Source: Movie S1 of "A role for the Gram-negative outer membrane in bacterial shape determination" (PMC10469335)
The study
The authors use Escherichia coli K-12 to study how the cell envelope layers relate to the Rod complex, the cell wall synthesis machine for elongation, which includes MreB filaments and MreC.

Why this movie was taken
To compare MreB dynamics in cells without and with O-antigen, the long sugar chains on outer membrane lipopolysaccharide. Left, wbbL(INS): wbbL is disrupted, no O-antigen. Right, wbbL(+): intact wbbL at its native locus, O-antigen made. Both strains have normal chromosomal mreC and overexpress from a plasmid mreC(R292H), a dominant-negative allele defective in stimulating the Rod complex (LB + 1 mM IPTG). MreB is tagged with mNeon (internal sandwich fusion at the native locus). Top: MreB-mNeon (green) over a single phase contrast reference frame, so the phase image is not a time series. Bottom: MreB-mNeon alone (grey), with examples of TrackMate particle tracks in colour, each colour a separate track. Cells on agarose pads at room temperature, microscope with TIRF laser illumination; one frame every 3 s for 3 min (printed clock 0 to 180 s). Scale bar 2 µm. The yellow "1" is not explained.

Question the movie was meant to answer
How do MreB particles move in each strain, and does their movement differ between the two?

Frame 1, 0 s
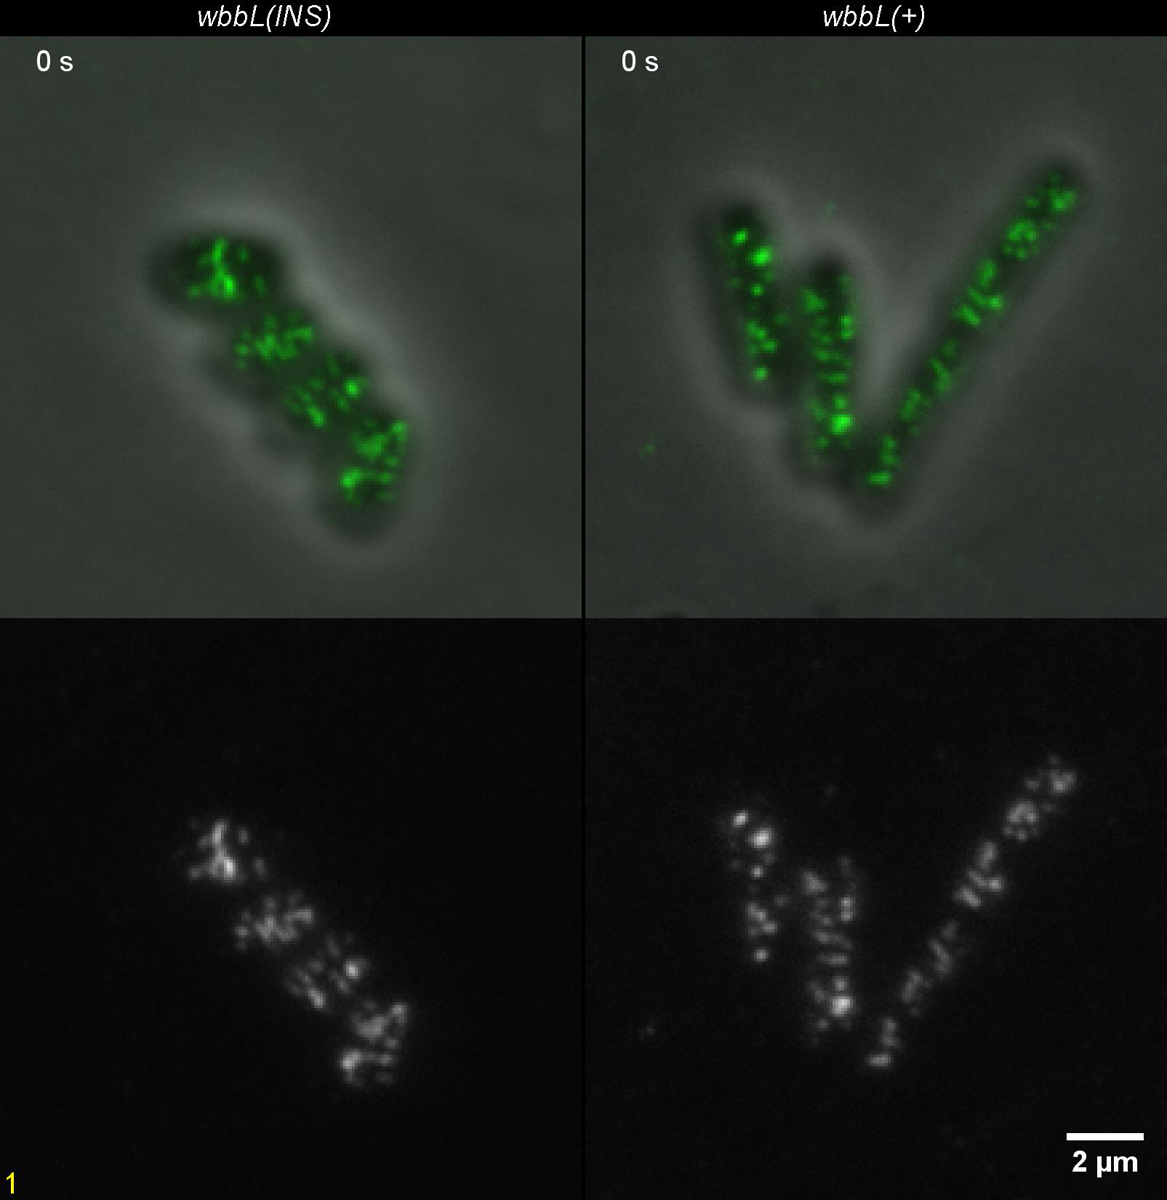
The Rod complex builds the side wall that keeps E. coli a rod. From other work, short MreB filaments lie against the inner membrane and orient the machine around the cell's circumference, while MreC is thought to activate the RodA-PBP2 synthase pair. The synthase's insertion of new peptidoglycan drives the filaments along, so directed MreB movement across the short axis reports working complexes, and stalled or wandering spots suggest idle ones. MreC(R292H) is stable but cannot promote Rod activity, and as the only MreC it leaves cells spherical [PMC6207328]. Overproduced here over normal MreC, it probably occupies complexes without stimulating them. The test is whether O-antigen, in the outermost envelope layer, changes how MreB behaves under that block.

At the start, shape already separates the strains. The wbbL(INS) cells are short, wide and rounded, packed in a cluster, as expected when elongation fails but growth and division continue; the last one has two lobes and is probably dividing. The wbbL(+) cells are narrower, straight rods, suggesting that they have kept more side-wall synthesis. Both still assemble MreB into many membrane-associated spots and short bars, so the block has not abolished filament assembly. In the wbbL(+) rods several bars lie across the long axis, the orientation expected for circumferential synthesis. One wbbL(INS) cell also has slender, parallel crosswise bars, while the cell at the undivided end holds a branched MreB cluster. One frame cannot show whether any of this MreB is moving.

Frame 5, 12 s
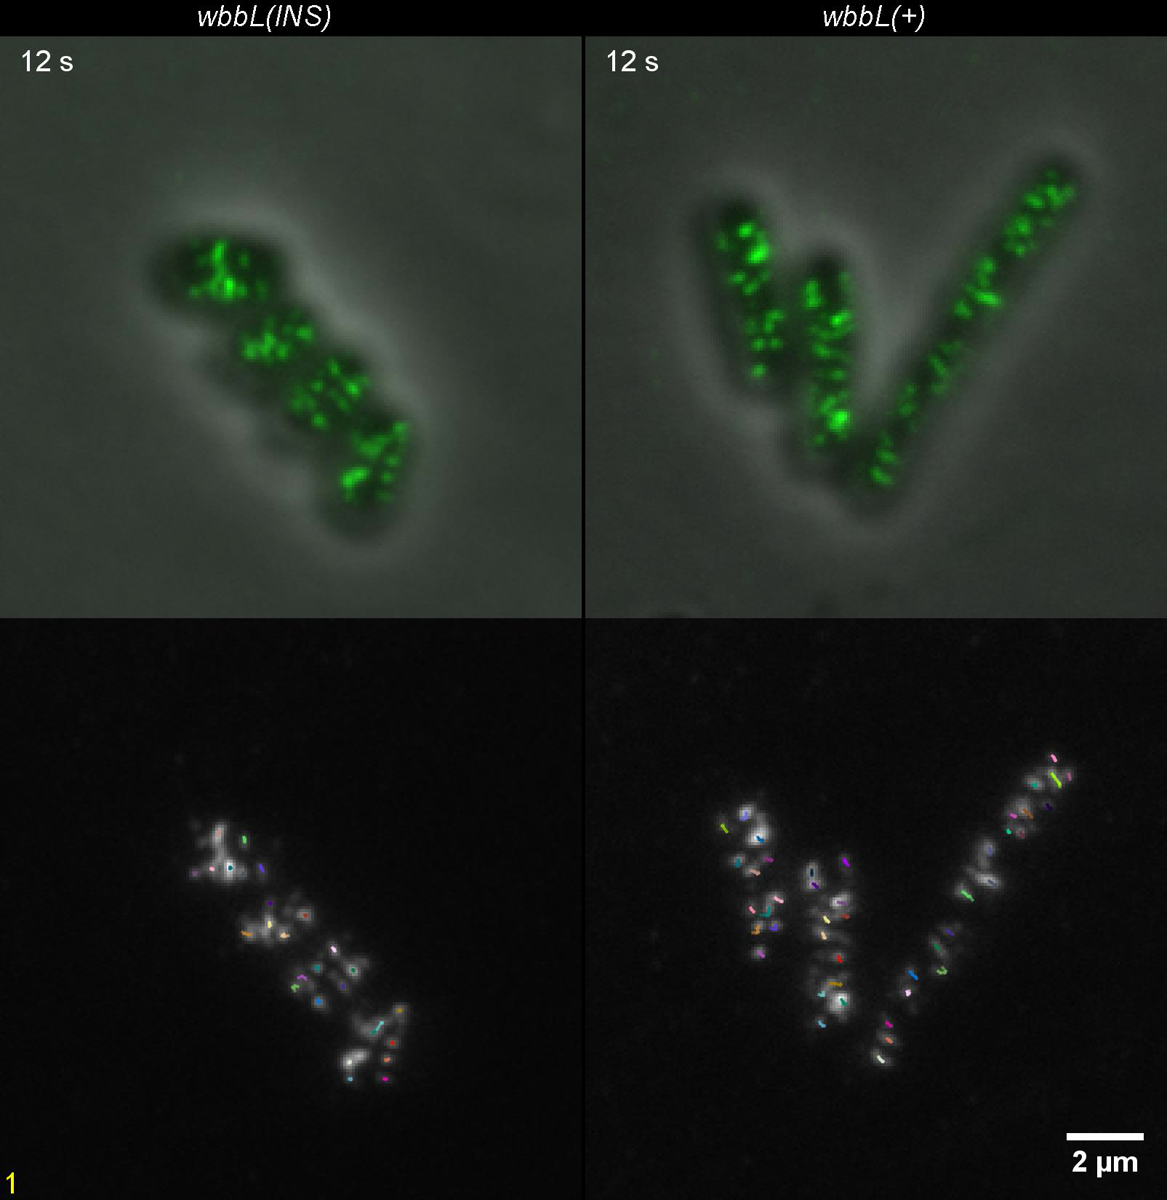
In the wbbL(+) rods, a few Rod complexes are probably already at work, because some MreB particles shift around the circumference. Nearly every wbbL(+) track now leans the same way, but that shared lean is no sign of synthesis: the whole field slips by about 0.1 µm between 6 and 12 s, in a direction that happens to cross the longest rod. Allowing for the slip, about 5 of 38 particles, in the left and longest rods, still move more than 0.2 µm across the short axis within 12 s. That is near the 22 ± 6 nm per second reported for MreB-mNeon in wild-type E. coli [PMC6207328]. Most filaments in the same cells barely move, so active and idle complexes may coexist.

In wbbL(INS), most tracks remain dots or tiny hooks, and the bright branched MreB cluster in the end cell stays where it was. A few particles shift a little, but none of about 24 moves that far across the short axis. This fits filaments that assemble but lack a synthase pushing them. Four steps cannot yet separate slow directed motion from jitter, so the difference is provisional.

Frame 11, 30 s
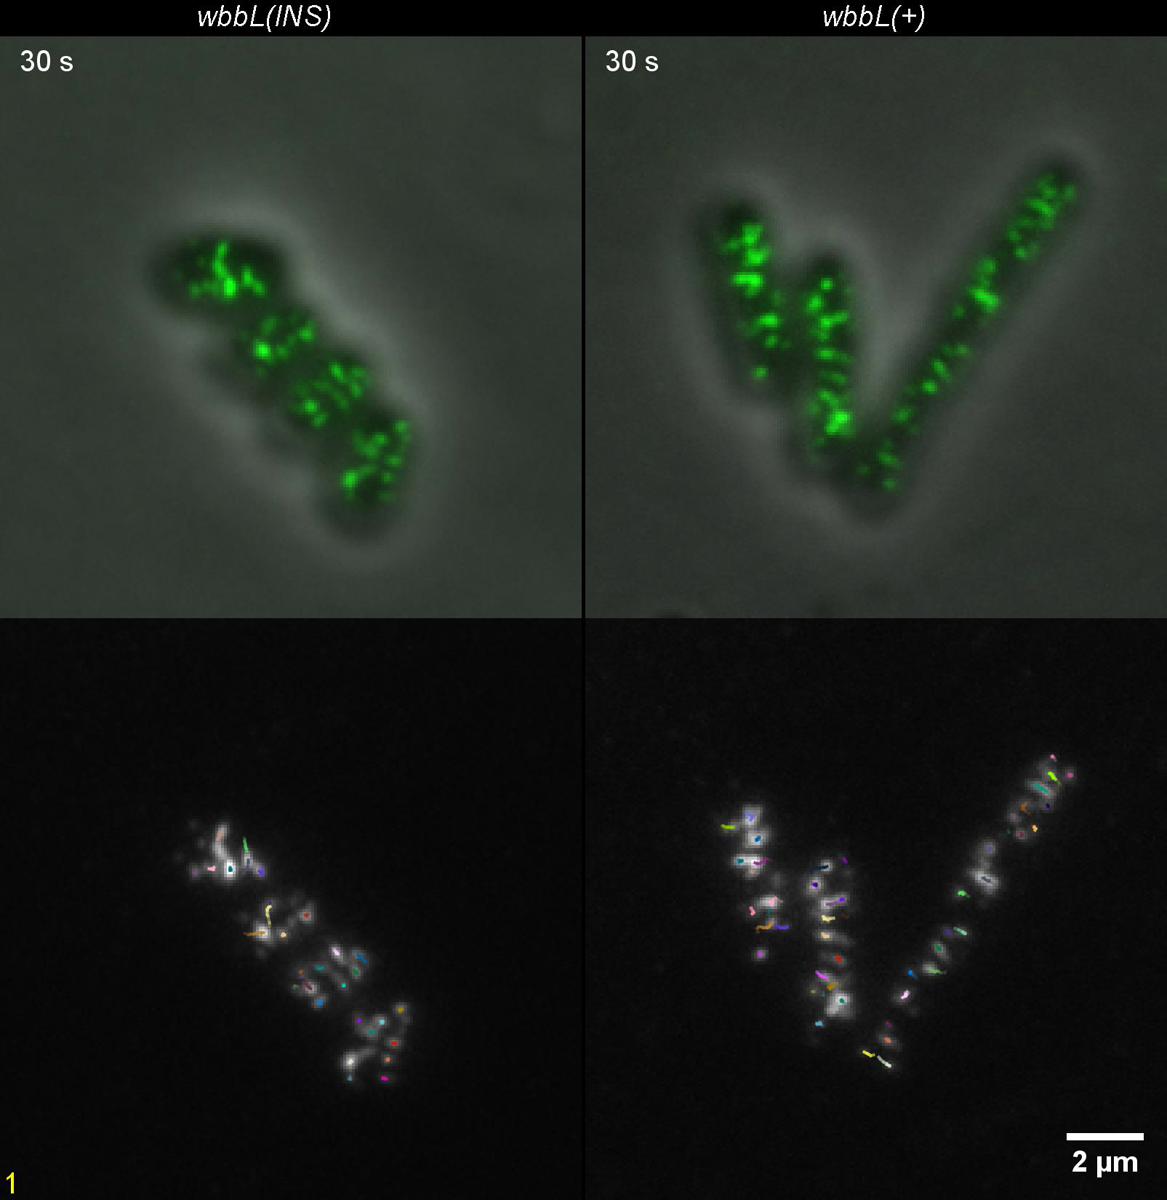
Some Rod complexes in the wbbL(+) rods travel around the circumference, as expected if wall insertion is pulling MreB along. The field is steady now, so the movement belongs to the particles: in the middle rod several MreB particles lay crosswise tracks, new ones appear along the lower half of the longest rod and near its pole beside its neighbours, and the left rod also has several. They span about 0.3-0.5 µm at some 10-20 nm per second. The bright patches in the same cells barely move, so probably only a fraction of complexes is active.

The wbbL(INS) complexes are not all idle either. In the end cell one MreB particle covers about 0.4 µm across the short axis, while a second sets out from the opposite edge and runs the other way, toward the first. Opposite directions side by side cannot be drift and suggest separately driven complexes. In the next cell two particles take roughly perpendicular paths, one bent. Most others stay as dots or short stubs. The strains therefore seem to differ mainly in how many particles move: over this interval about 9 of 38 wbbL(+) particles but 3 of 24 in wbbL(INS) shift more than 0.2 µm crosswise within 12 s.

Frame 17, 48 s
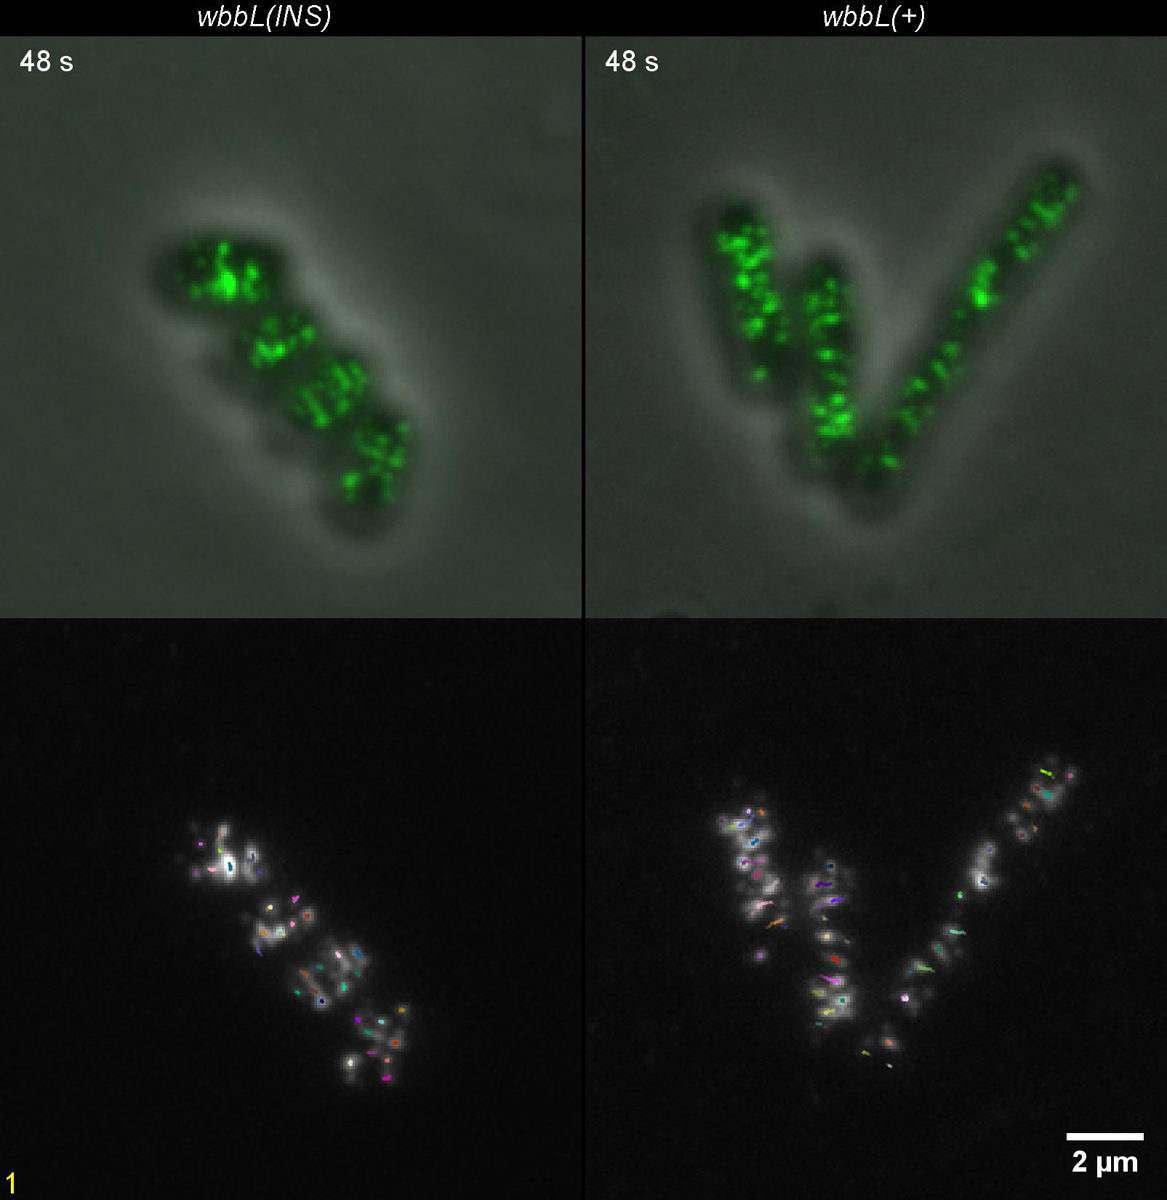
In the wbbL(+) rods, a subset of Rod complexes probably keeps inserting wall and carrying MreB around the circumference. At the longest rod's pole beside its neighbours, one MreB particle fades out within about 10 s after a crosswise run, and its remaining track sits at the cell's edge. Most likely it rounded the side beyond the TIRF layer, though disassembly would look similar. Crosswise tracks also persist along that rod and the middle one, while the longest rod's bright mid-cell patch stays put. In the left rod, the bright patches near the upper pole resolve into smaller spots across its width, so they are loose groups of filaments rather than fixed structures.

In wbbL(INS), mobile particles are fewer. Of the 30 s runs, one in the end cell ends and the two in the next cell shrink to stubs on spots that have stopped. The second end-cell particle pauses, then resumes in its original direction, and the next cell gains one new crosswise track of about 0.4 µm along its outer edge. The rest give mostly dots and short stubs. The end cell's bright MreB cluster holds position as its arm separates, so remodelling goes on beside a few moving complexes.

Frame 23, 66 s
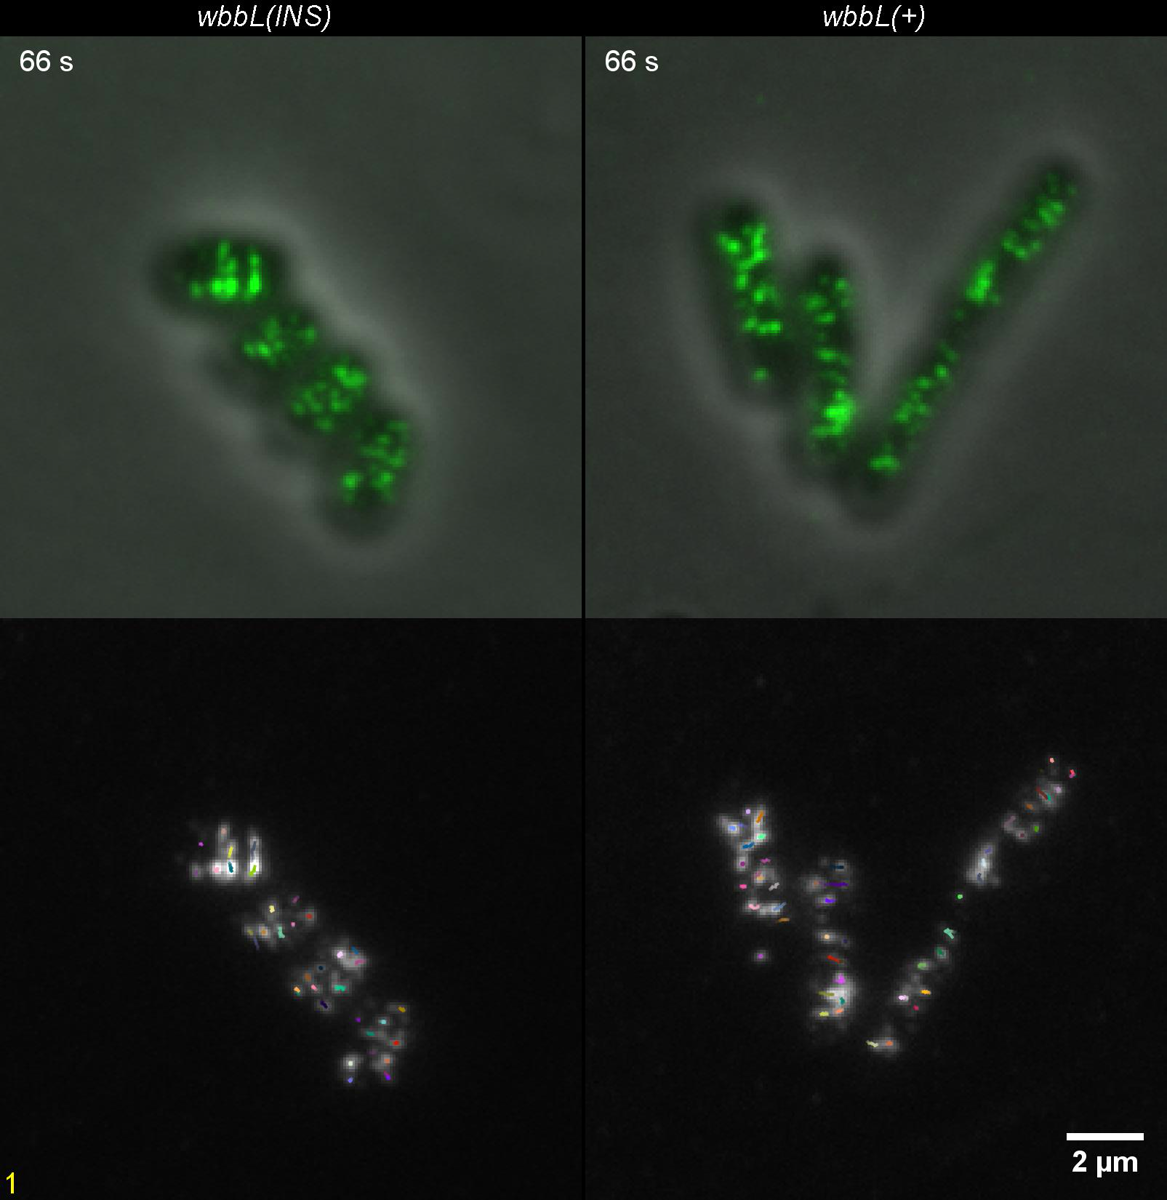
In the wbbL(INS) end cell, MreB has reorganised into two or three roughly parallel bars across the short axis, replacing the branched cluster. Transport helps to build them. The particle that set out from one edge at about 12 s has now travelled some 0.7 µm toward the other at roughly 13 nm per second, and a second particle follows from the same edge, so together they lie as one bar. Rod complexes in this cell can therefore align circumferentially, perhaps by following membrane curvature, and some probably remain active despite MreC(R292H). Bundling or new assembly could add to the bars. The other three wbbL(INS) cells still show mostly dots and stubs.

In the wbbL(+) middle rod, two neighbouring MreB particles travel crosswise in opposite directions. One covers about 0.4 µm in 18 s, roughly 20 nm per second, as expected of independent synthesis-driven complexes rather than shared drift. Spots in this rod's lower cluster crowd together, while the longest rod's mid-cell patch stays put. The strains still seem to differ in how many particles move, but not in the direction that moving particles take.

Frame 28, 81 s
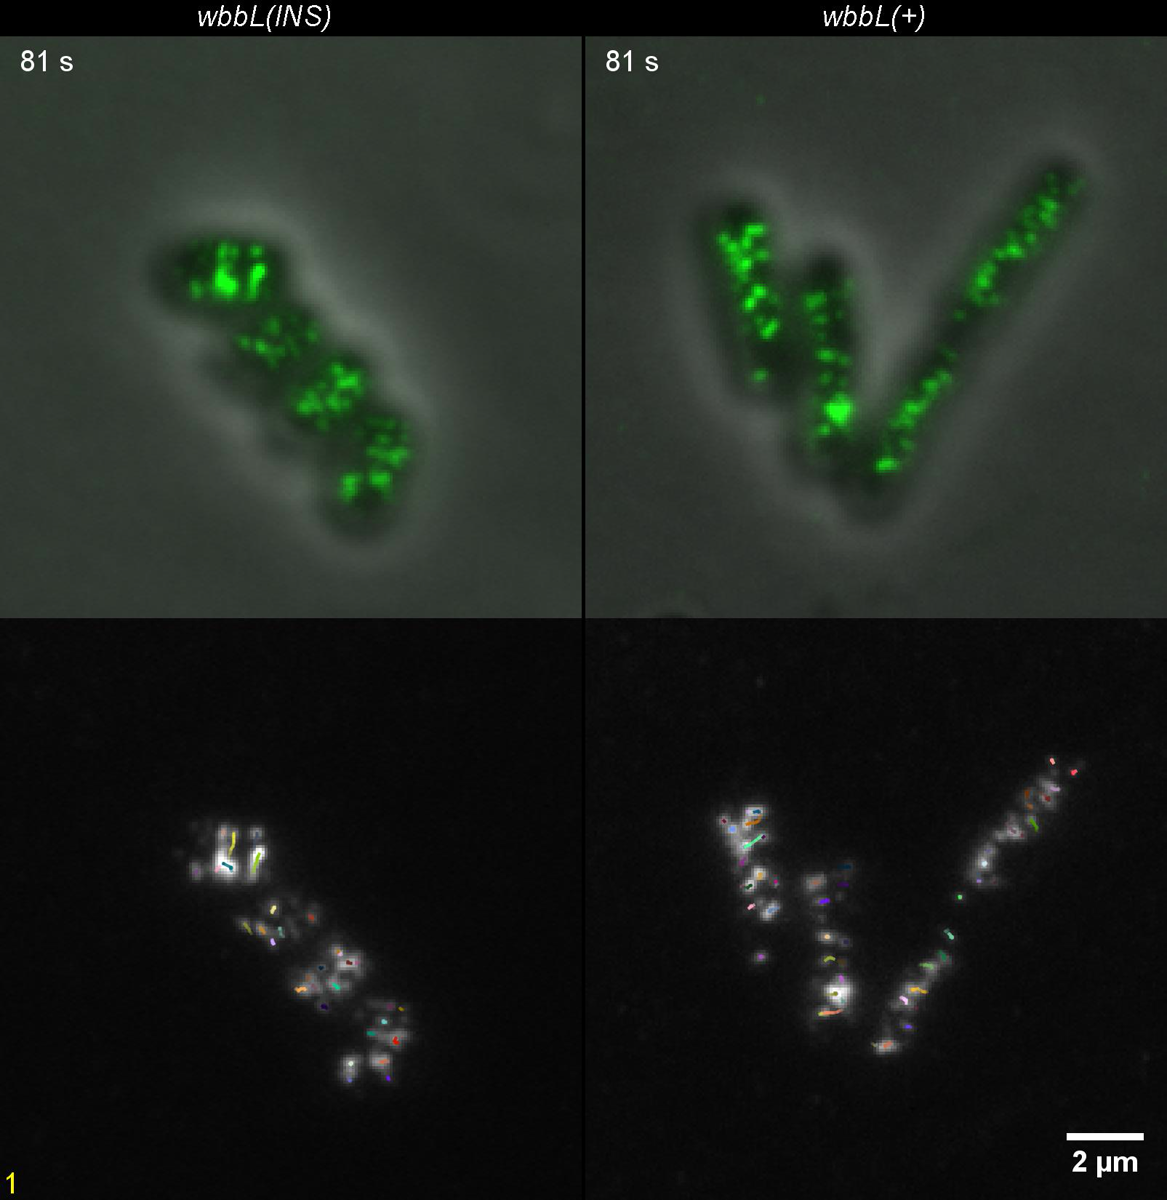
Rod complexes in the wbbL(INS) end cell now look active rather than merely aligned. Two MreB tracks lengthen along its crosswise bars, from short stubs to about 0.5-0.6 µm, some 20 nm per second, while the particle ahead of them reaches the far edge after crossing about 1 µm since 12 s. The paths are as long and fast as in wbbL(+) and so compatible with wall insertion, although growth or merging of filaments within a bar could also shift a tracked peak. The bars themselves are regrouping into a bright patch and a bent bar. The block is therefore probably leaky or uneven between cells, since MreB in the other three wbbL(INS) cells still gives mainly dots and stubs, with a few short crosswise dashes in the adjoining cell.

In the wbbL(+) rods, particles keep travelling around the circumference: crosswise tracks of about 0.5 µm lie in the lower half of the longest rod and below the middle rod's cluster, and the left rod has an oblique one. The middle rod's cluster condenses into one bright focus, perhaps as filaments meet or overlap. The longest rod's mid-cell patch, stationary until now, is loosening into dimmer spots.

